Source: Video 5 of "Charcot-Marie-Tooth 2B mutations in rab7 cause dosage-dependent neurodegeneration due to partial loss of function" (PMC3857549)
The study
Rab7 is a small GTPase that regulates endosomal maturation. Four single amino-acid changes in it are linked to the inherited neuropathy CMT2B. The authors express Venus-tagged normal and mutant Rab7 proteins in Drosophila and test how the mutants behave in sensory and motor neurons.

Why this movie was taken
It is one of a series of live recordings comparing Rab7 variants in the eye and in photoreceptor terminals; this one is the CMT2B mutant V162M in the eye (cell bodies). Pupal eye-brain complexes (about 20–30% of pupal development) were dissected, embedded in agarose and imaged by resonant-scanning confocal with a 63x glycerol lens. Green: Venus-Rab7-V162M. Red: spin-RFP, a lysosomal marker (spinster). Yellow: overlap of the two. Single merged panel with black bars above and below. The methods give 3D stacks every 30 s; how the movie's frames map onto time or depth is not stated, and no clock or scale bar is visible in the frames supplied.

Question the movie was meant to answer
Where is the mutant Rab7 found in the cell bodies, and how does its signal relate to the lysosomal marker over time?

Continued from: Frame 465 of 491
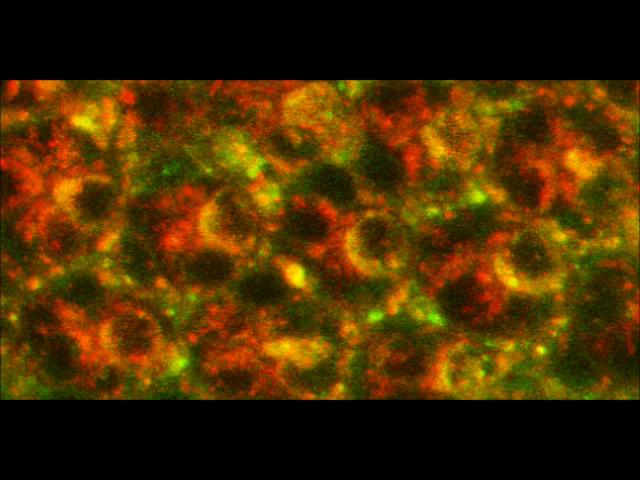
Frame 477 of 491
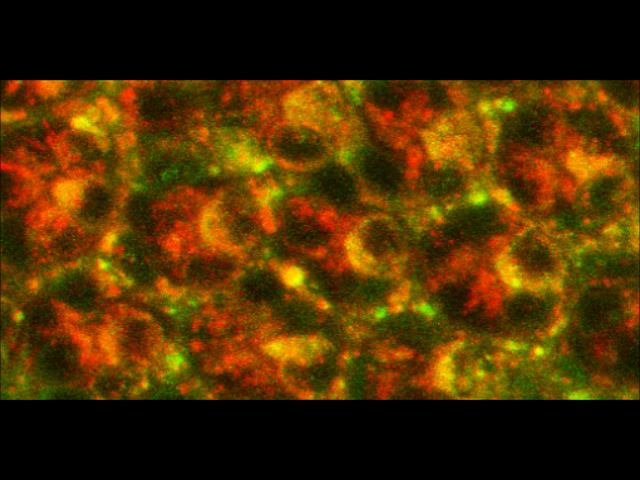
A Spinster-rich, Rab7-V162M-poor lysosomal compartment extends through the narrow cytoplasm beside the left-central crescent. It first appears as a punctum below a double-positive cluster, then becomes a short rod as that cluster shrinks to smaller pieces. The lysosome may have been transported and stretched there, or separated from the cluster, but a tilted compartment entering the plane would look similar, so fission is unproven.

The double-positive body between nuclei rounds up, and puncta line up again beyond it, so the strand missing in the last note has partly returned. This favours endolysosomes spaced along a recurring path, with the main body staying intact.

The lower-right shell becomes a thick cap, while the upper-right disc fills and the lower-left ring blurs, changes best explained by depth. The central and right-hand crescents still face their Spinster-rich cores. A Rab7-rich, Spinster-poor punctum brightens above the upper-right nuclei, so mutant Rab7 and Spinster continue to overlap only partly.

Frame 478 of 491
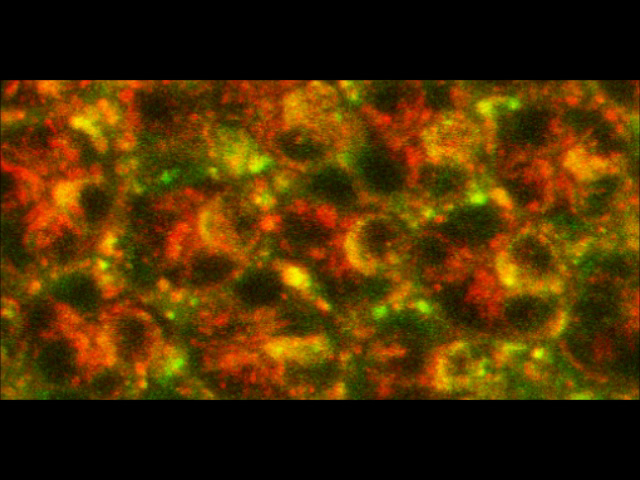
The Spinster-rich lysosomal compartment beside the left-central crescent is no longer a rod. Within one frame step it is a compact body, separated by a gap from the double-positive cluster above, which has itself become a small mixed group of Rab7-V162M and Spinster puncta. The lysosome may have recoiled after being stretched, or detached, but the rod may equally have been a tilted or chance alignment, so my earlier reading of it as extending was not a lasting change.

The double-positive body between nuclei does the reverse: it lengthens and points along the line of puncta leading to a Spinster-rich one, again suggesting endolysosomes strung along a shared path.

The lower-right cap appears as a nearly complete ring, and the left-central crescent thins as the dark oval below it clears. Such simultaneous changes suggest the next recorded time point, cut at a slightly different depth. The Rab7-rich, Spinster-poor bodies along the lower cytoplasm persist, with no sign of Spinster gain.

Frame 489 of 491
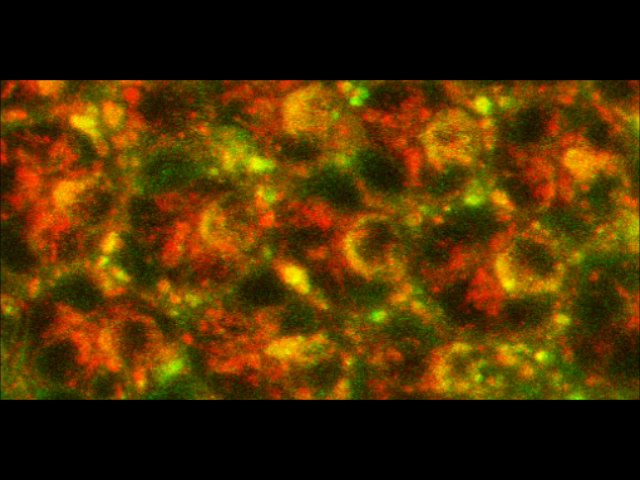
The double-positive endolysosome between nuclei stays intact while its neighbours along the path change. The Spinster-rich punctum at the far end gives way to a thin, weaker tail, which then fades further, and the main body lengthens and recompacts slightly. The punctum may have moved away or left the plane; nothing shows that it fused.

Rab7-V162M-rich, Spinster-poor bodies are less stable here. Of the neighbouring pair along the lower cytoplasm, one shrinks and is then lost, while its partner persists without gaining Spinster. Near the upper-right disc, an elongated Rab7-rich body becomes compact, and small Rab7 puncta appear farther along the top late on. Clustering or transport is plausible, but all this happens in two quick steps alongside changes in several nuclei, so depth contributes.

The top shell fills to a disc as the lower-right rim disappears, best explained by depth. The central and right-hand crescents still face their Spinster-rich cores, and the mutant still occupies membranes with and without much Spinster.

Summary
Rab7 normally cycles between the cytosol and late endosomes, where its GTP-bound form promotes transport and lysosomal fusion. Here Rab7-V162M forms a cytoplasmic haze and concentrates on discrete compartments, many sharing Spinster. The movie holds 101 recorded images, most shown for four or five frames, with long holds at the arrows (15–36, 163–185). If each is one 30 s stack, it covers about 50 minutes.

Between cells, double-positive compartments stretch into a tail by frame 91; it shortens to a stub by 127, lengthens again and is lost at 217. Rab7-rich bodies align into a rod by 186 and disperse by 217. A compact double-positive body near the tissue centre is present at the start, returns briefly at 64 and 109, and a similar one at the same spot persists in most images from 285 to 489. Clustering, alignment and transport are likely; fusion and fission were never proven.

Double-labelled shells fill and reopen, sometimes together (141, 150, 262, 312, 321), but across the movie their changes are only weakly correlated (mean r about 0.2). Shared depth shifts explain some; nuclei moving separately probably explain the rest. The thick label nevertheless stays on the half facing the Spinster-rich core in nearly all images of the central and right-hand shells.

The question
Location is clear: V162M is on membrane compartments and in a diffuse pool, with nuclei largely unlabelled. Overlap with Spinster is substantial but incomplete, and steady: the two signals correlate at 0.60–0.64 from early to late. Shells and caps carry both markers; some bodies are Rab7-rich and Spinster-poor (186, 262, 489), and cluster cores are Spinster-rich and Rab7-poor. The Rab7 signal falls by about 30% while Spinster does not. Dark nuclei and haze fall together, so this is probably bleaching, and the redder late balance does not show Rab7 leaving lysosomes.

Marker exchange is less certain. At the first marked site Spinster rises and stays high (15 to 91); at the second it rises on one side and falls back (186 to 217). Either could be docking, fusion or overlap in depth.

The companion recordings add a comparison. Wild-type Rab7 sits mainly on many sharply outlined round compartments with little haze; GDP-locked T22N is almost all haze. V162M lies between: its haze is 24–29% of its brightest signal, against about 12% for wild type and 33% for T22N, and round Rab7 rims are rare. Its correlation with Spinster is like wild type (0.57–0.63) and above T22N (about 0.44). This suggests V162M reaches endolysosomes but less completely, although single recordings, expression level, depth and display scaling could all contribute.

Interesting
First, published work describes CMT2B mutants as fast-exchanging, mostly GTP-bound and more membrane-associated, with slowed recovery after bleaching (PMC10527268). The strong haze here does not obviously fit. Unresolved small vesicles, or more protein than membrane sites can hold, could explain it. Confidence is low to moderate. Matched expression levels, membrane fractionation and photobleaching of wild type and V162M in these cells would test it.

Second, a double-labelled shell recurs at a similar position beside many Spinster-rich cores, while neighbouring dark ovals lack rims (321, 384). One photoreceptor per ommatidium may have a distinct, polarised endolysosomal layer, or simply express more Venus. I am fairly confident of the pattern, not the cell identity. Photoreceptor-subtype and nuclear markers, plus endogenously tagged Rab7, would help.

Third, double-positive bodies line up repeatedly in narrow cytoplasm (91, 384, 478) and reappear at one spot, suggesting a shared track or anchoring site, or merely confinement. Confidence is low. Faster full-volume imaging with a microtubule marker, before and after depolymerisation, could separate these.

